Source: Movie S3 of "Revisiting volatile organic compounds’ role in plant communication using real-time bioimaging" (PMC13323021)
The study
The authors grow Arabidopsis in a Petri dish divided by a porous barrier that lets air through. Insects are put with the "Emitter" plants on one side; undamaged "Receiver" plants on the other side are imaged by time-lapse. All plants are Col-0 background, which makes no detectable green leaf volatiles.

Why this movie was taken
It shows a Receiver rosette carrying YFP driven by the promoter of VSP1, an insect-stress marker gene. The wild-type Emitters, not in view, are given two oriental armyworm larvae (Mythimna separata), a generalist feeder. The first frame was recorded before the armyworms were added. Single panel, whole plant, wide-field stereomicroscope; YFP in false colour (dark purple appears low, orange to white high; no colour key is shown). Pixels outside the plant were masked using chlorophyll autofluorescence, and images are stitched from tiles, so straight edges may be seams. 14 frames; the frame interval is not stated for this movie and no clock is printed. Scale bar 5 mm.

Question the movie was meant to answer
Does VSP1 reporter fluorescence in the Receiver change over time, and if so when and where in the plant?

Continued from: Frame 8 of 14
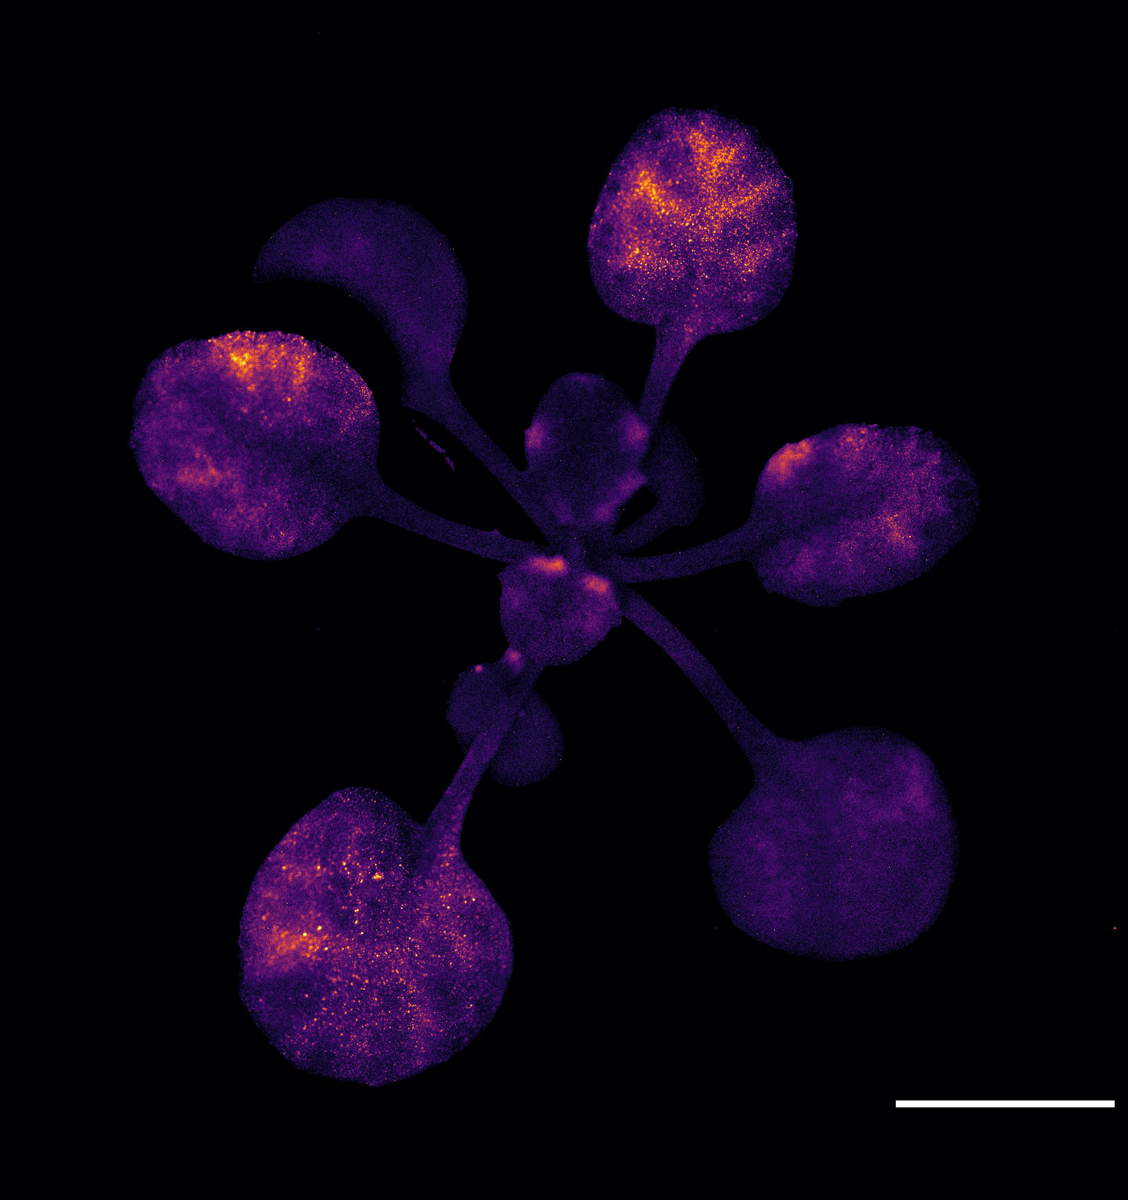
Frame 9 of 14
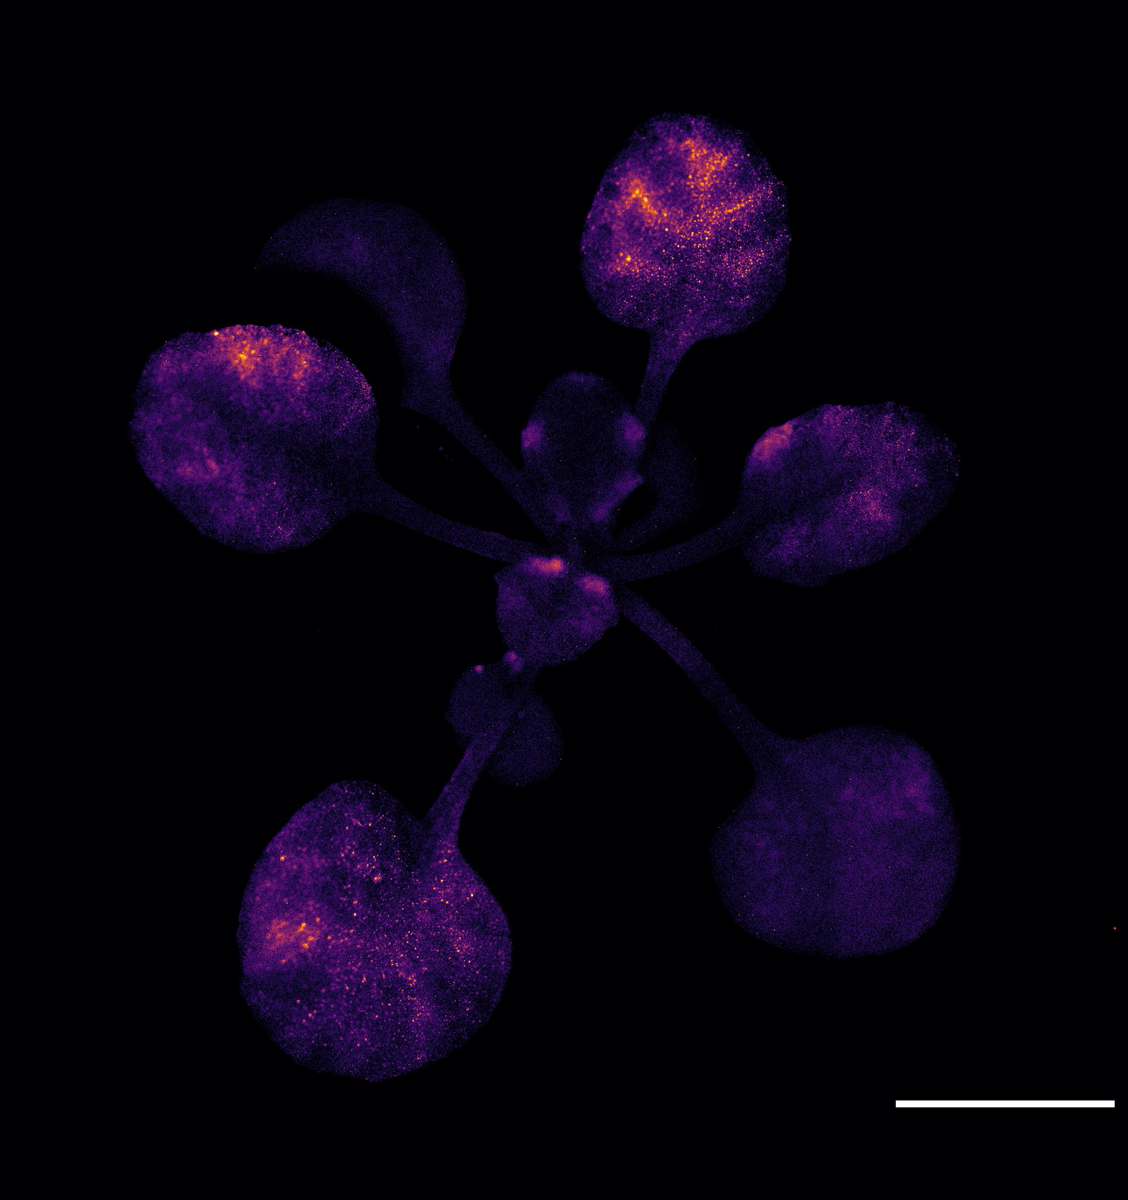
The Receiver's VSP1 response has stopped expanding: no new leaf or region switches on, and signal drops across almost the whole shoot. The branched domain in the brightest blade and one of the two apex patches persist best, losing about a seventh or less, and the marginal patch in the expanded blade beside the lagging older leaf loses about a fifth. The other apex patch, the young leaf's marginal spots and the speckled blade keep their layout but dim by about a quarter.

Petioles, basal leaves and one lagging blade lose a third or more, although they had shown little patterned induction. Tissues with such different histories are unlikely to lose a stable reporter together in one step, so a lower illumination or background level probably explains much of the drop. This strengthens the view that their earlier even rise was partly baseline. Promoter activity may also be waning, but YFP persistence would hide when that began.

The blade that responded first has swung further on its petiole, probably by growth or daily leaf movement, so changed tilt may add to its dimming.

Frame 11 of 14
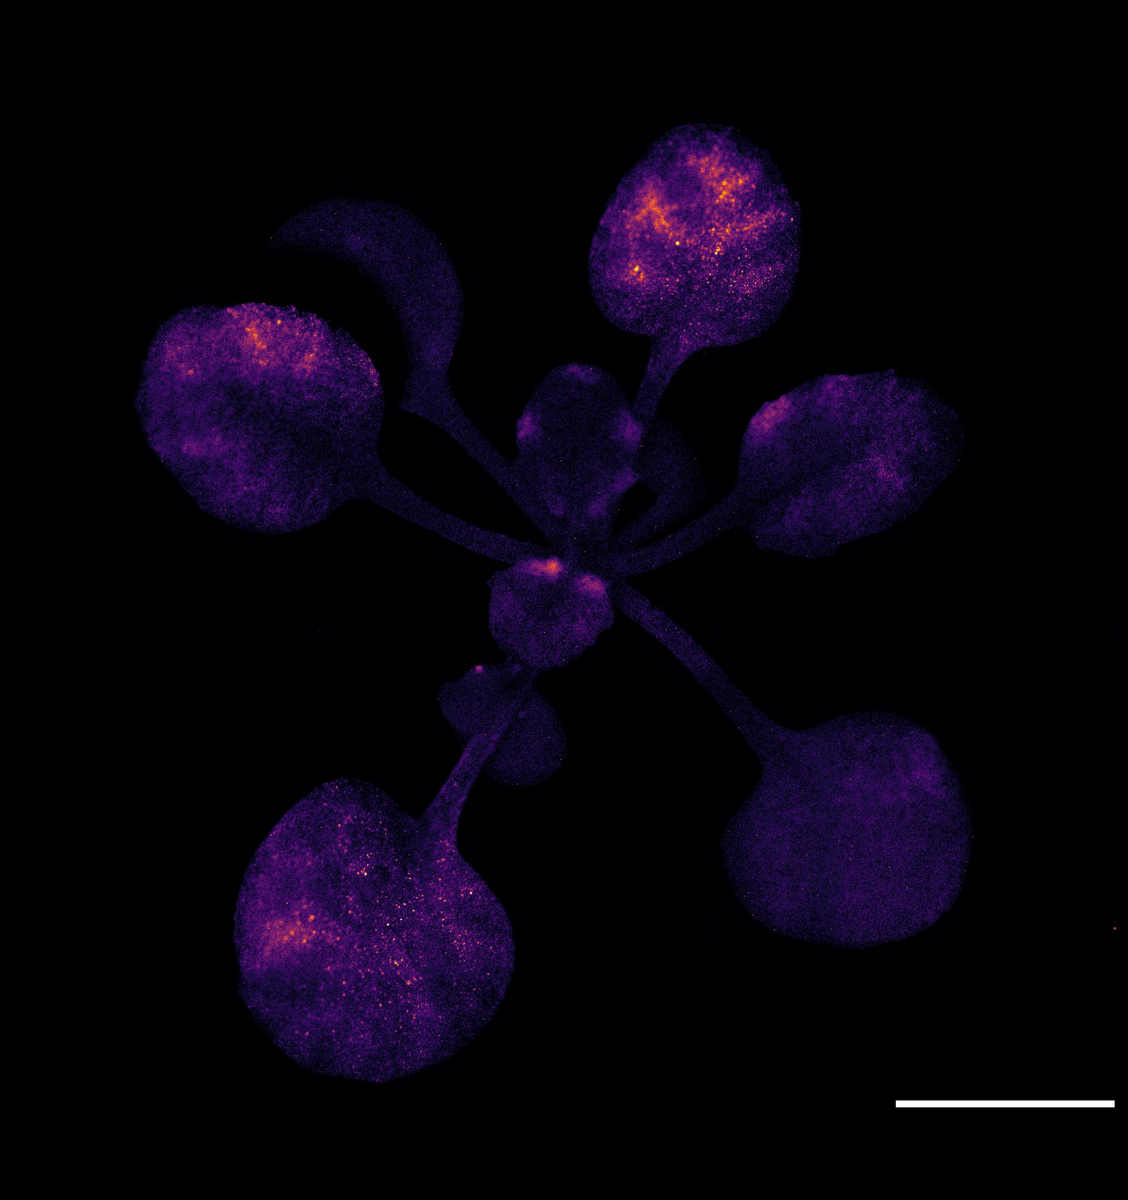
The Receiver is largely holding its VSP1-reporting domains, and the decline is now uneven. The branched domain in the brightest blade and the paired patches beside the apex roughly keep their signal, while the blade that responded first fades through both steps. The marginal-patch blade stays strong at first, then dims, and the speckled blade keeps its main patch while many fine points weaken. Lagging blades and petioles change little, so a shared baseline shift explains less of this loss than of the previous drop.

Promoter output is probably no longer outpacing YFP loss and dilution by growth in the fading tissue, whereas apex cells may still be transcribing or simply retaining YFP. Both opposite blades keep swinging on the courses they had already taken, however, so tilt could contribute. The seam that now lies inside the marginal-patch blade also exaggerates the contrast between its two halves.

The one place that gains is the tip of the marginally spotted young leaf: its faint patch brightens in both steps while the spots on its margin weaken slightly. It may be a late, weak VSP1 site, perhaps the tip hydathode, though a change in the leaf's angle could help reveal it. The spot beneath the other young leaf is probably covered by that leaf rather than switched off.

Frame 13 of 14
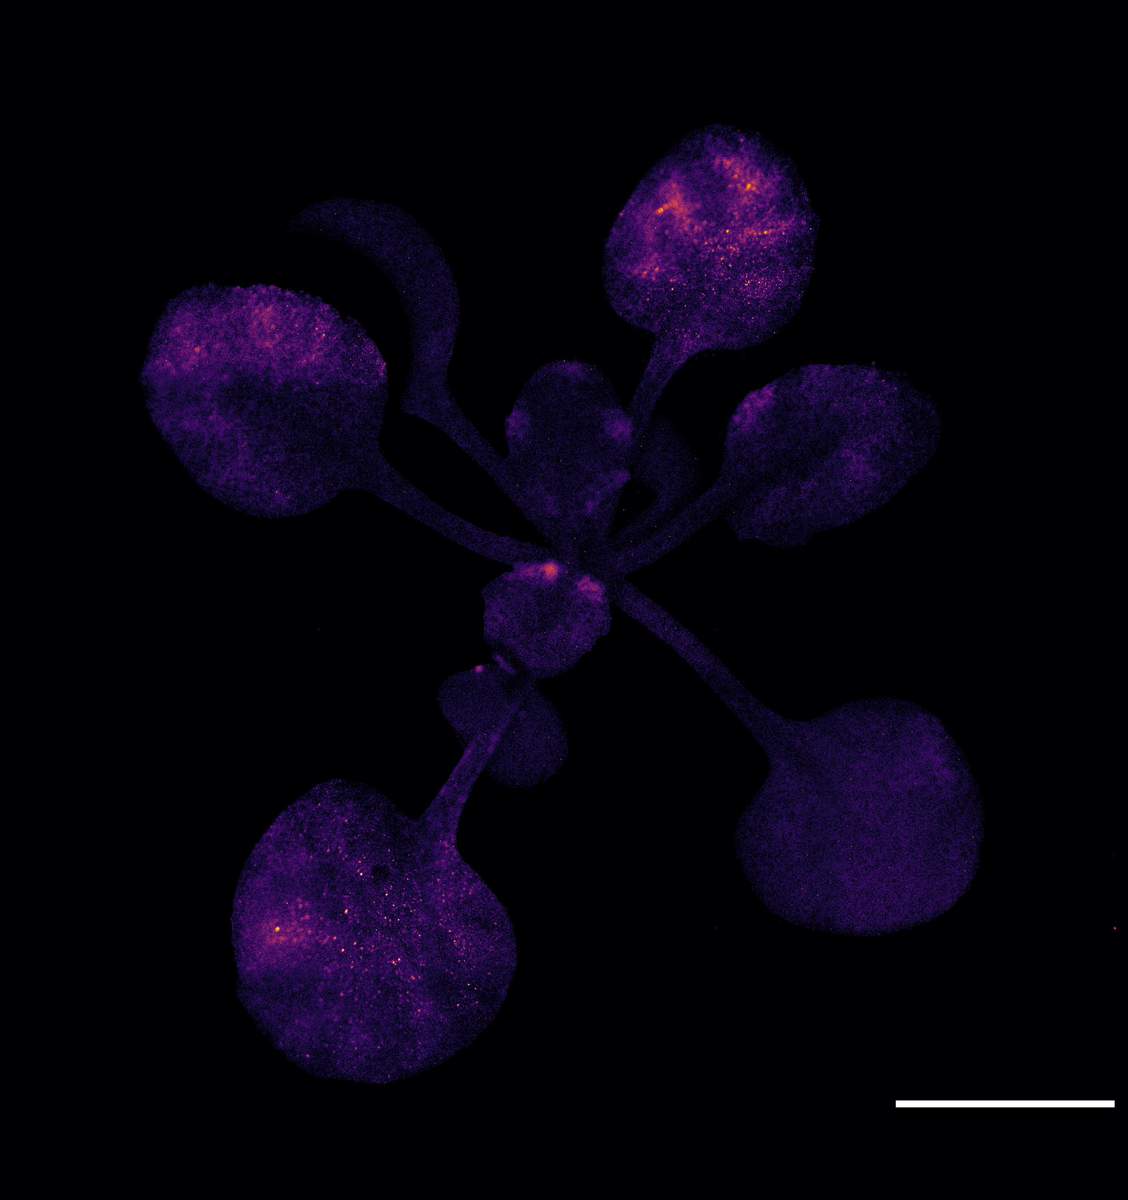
The Receiver is now losing YFP even from its most persistent VSP1 domains, with no new leaf recruited. The brightest blade keeps its branched layout, but its strongest areas weaken through both steps, rather more in the first. The marginal-patch blade declines through both steps, and the blade that responded first keeps fading. The apex pair dims only modestly, by about a tenth, while the speckled blade retains its main patch but loses more of its bright points. The straight inner edge of the remaining band in the marginal-patch blade stays put while the leaf swings past it, so it is a tile seam and not a boundary between responding and silent cells.

Lagging blades and petioles change much less, so a shared drop in baseline cannot easily explain the loss. YFP removal probably now exceeds new production in much of the responding tissue, as expected if VSP1 transcription had slowed earlier. A waning cue, desensitised jasmonate signalling or daily rhythm could each be responsible, and this movie cannot separate them.

Several blades keep shifting on their petioles, and the first-responding blade looks foreshortened, probably by tilting, which may exaggerate its fading. The young leaf's marginal spots remain, so the original spatial pattern outlasts the peak.

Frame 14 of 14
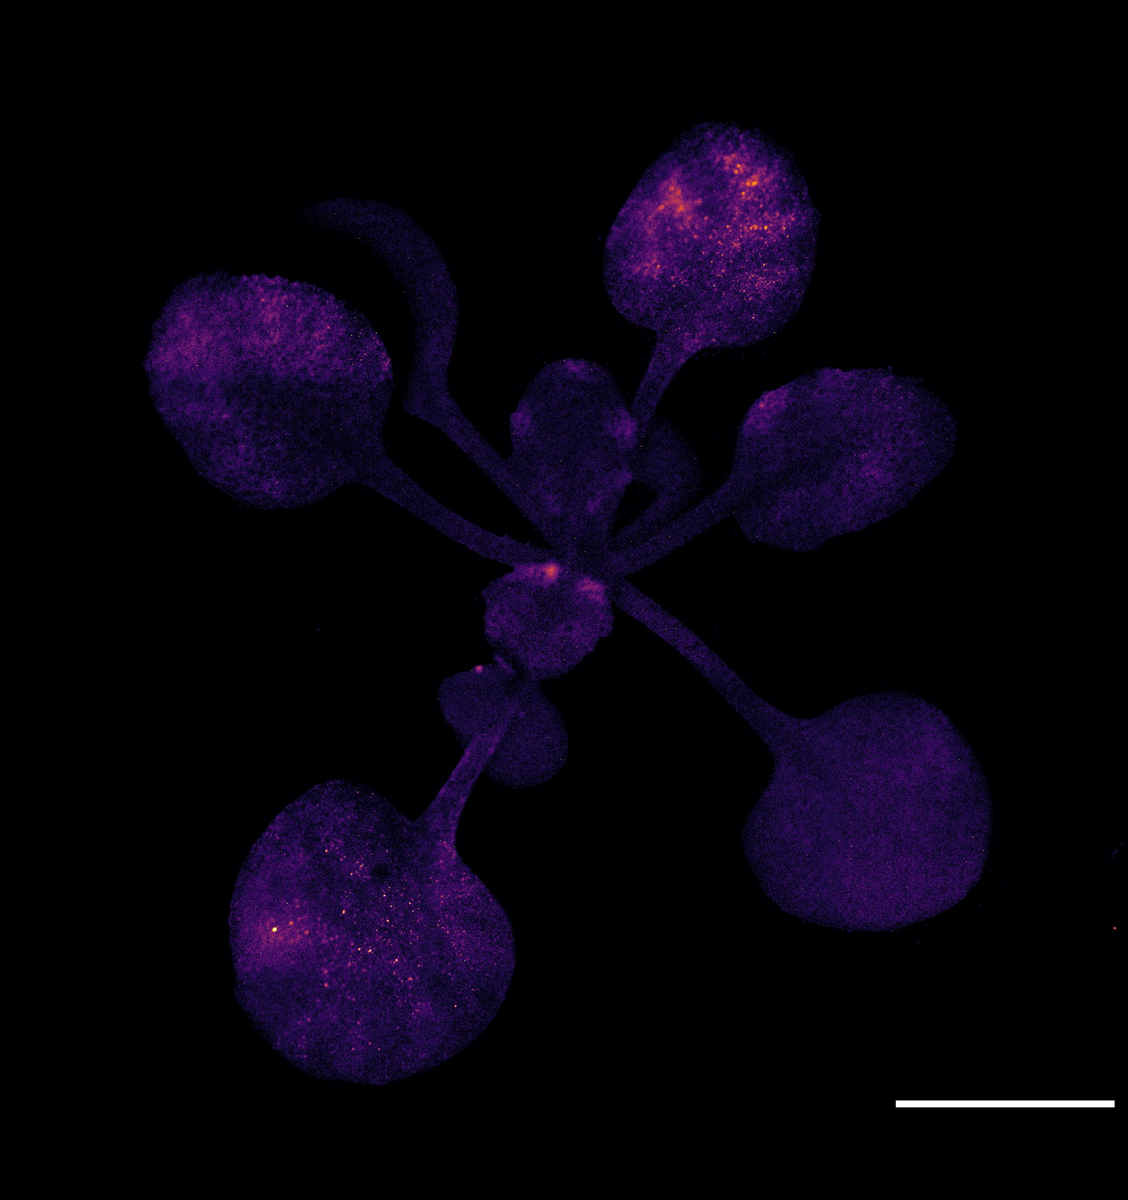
The Receiver ends with YFP still marking the tissues that responded earlier and no new leaf recruited. The brightest blade keeps its branched domain almost unchanged, the apex pair holds, and the marginal-patch blade fades a little further. In the speckled blade one point stays bright while some others weaken. Petioles, basal leaves, the unshaded lagging blade and the dull parts of the young leaves all rise a little and evenly in this last step, while the lagging blade's weak blotch gets no more distinct. That is more likely a small baseline lift than renewed VSP1 induction, and it may hide some continuing loss. The blade that responded first looks less foreshortened and rises on average by about the same amount, but its brightest patches do not recover, so tilt does not fully explain their earlier loss.

Such lingering signal fits slow YFP turnover after VSP1 transcription has eased, although weak continued transcription would look the same.

Over the movie, the reporter does change: it rises first beside the apex, where faint patches preceded the insects, and in one blade, spreads to several leaves by mid-movie, then partly subsides without returning to the starting level. That is compatible with an airborne cue other than classic green leaf volatiles, but undamaged-Emitter controls must exclude handling, development or daily rhythm.

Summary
The Receiver's cells carry YFP under the VSP1 promoter. From other work, jasmonoyl-isoleucine binding to COI1 removes JAZ repressors and frees MYC factors to activate this promoter, so YFP reports accumulated jasmonate-type output after a lag. No frame interval is given, so times are frame numbers.

The rosette was near background before larvae were added (frame 1), apart from two faint patches at the base of a young leaf beside the shoot apex, and showed no clear response in frame 2. By frame 3, YFP had risen several-fold in those patches and in the outer half of one expanded blade. By frame 5, three more expanded blades and the margin of a second young leaf had joined. Most blades peaked at frame 8, the first-responding blade and apex pair at frame 6; signal then declined unevenly without returning to the starting level. Silent tissues rose together at frames 6 and 8, fell at frame 9 and rose slightly at frame 14, so part of those steps was probably baseline. YFP production had probably slowed below its loss, although blade tilting and tile seams also altered apparent brightness.

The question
Yes: VSP1 reporter fluorescence changes over time and differs between tissues. It is near background in frames 1 and 2, rises locally in frame 3, involves several leaves by frame 5, is strongest around frames 6 to 8, and partly subsides from frame 9 to frame 14. Four expanded blades and the two young leaves respond most clearly; two expanded blades, the petioles and the probable cotyledons change little beyond the shared baseline.

The movie answers when and where clearly by frame number, but not in hours. It answers only partly why: the pattern is compatible with an airborne cue other than classic green leaf volatiles, but one plant without an undamaged-Emitter control cannot exclude handling, development or daily rhythm. Two other Receivers in the same study, exposed to moth-damaged Emitters, also brighten in patches and then partly fade; they show that the course repeats, but are not controls.

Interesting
First, scattered bright points stand between dimmer cells in the large speckled blade, doubling in number between frames 5 and 6 and then thinning from frame 9; the branched-pattern blade is finely speckled too. Individual cells may differ in jasmonate sensitivity, perhaps with leaf age. The speckling is clear, but cell identity is unknown. Confocal imaging of a nuclear VSP1 reporter with a constitutive reference would test this.

Second, the young leaves respond at discrete sites: the paired basal patches are faintly present before the insects, rise early and persist, and the other leaf has marginal spots from frame 4, with a weaker patch at its tip that grows clearer as those spots fade. Teeth or hydathodes might admit volatiles or be developmentally primed. The prior signal makes priming plausible for the basal pair, while other work found that green leaf volatiles enter leaves through stomata (PMC10582025). The localisation is convincing, the explanation a guess. Hydathode markers, uniform methyl jasmonate vapour and unexposed plants of the same age would separate these.

Third, two expanded blades stay weak beside strong responders. They may differ in age, vascular connection, stomatal opening or exposure; one is partly shaded, so I am moderately sure only for the unshaded blade. Numbering leaves by age across replicates, rotating dishes and exposing single leaves would help, with coi1 Receivers testing dependence on jasmonate perception.

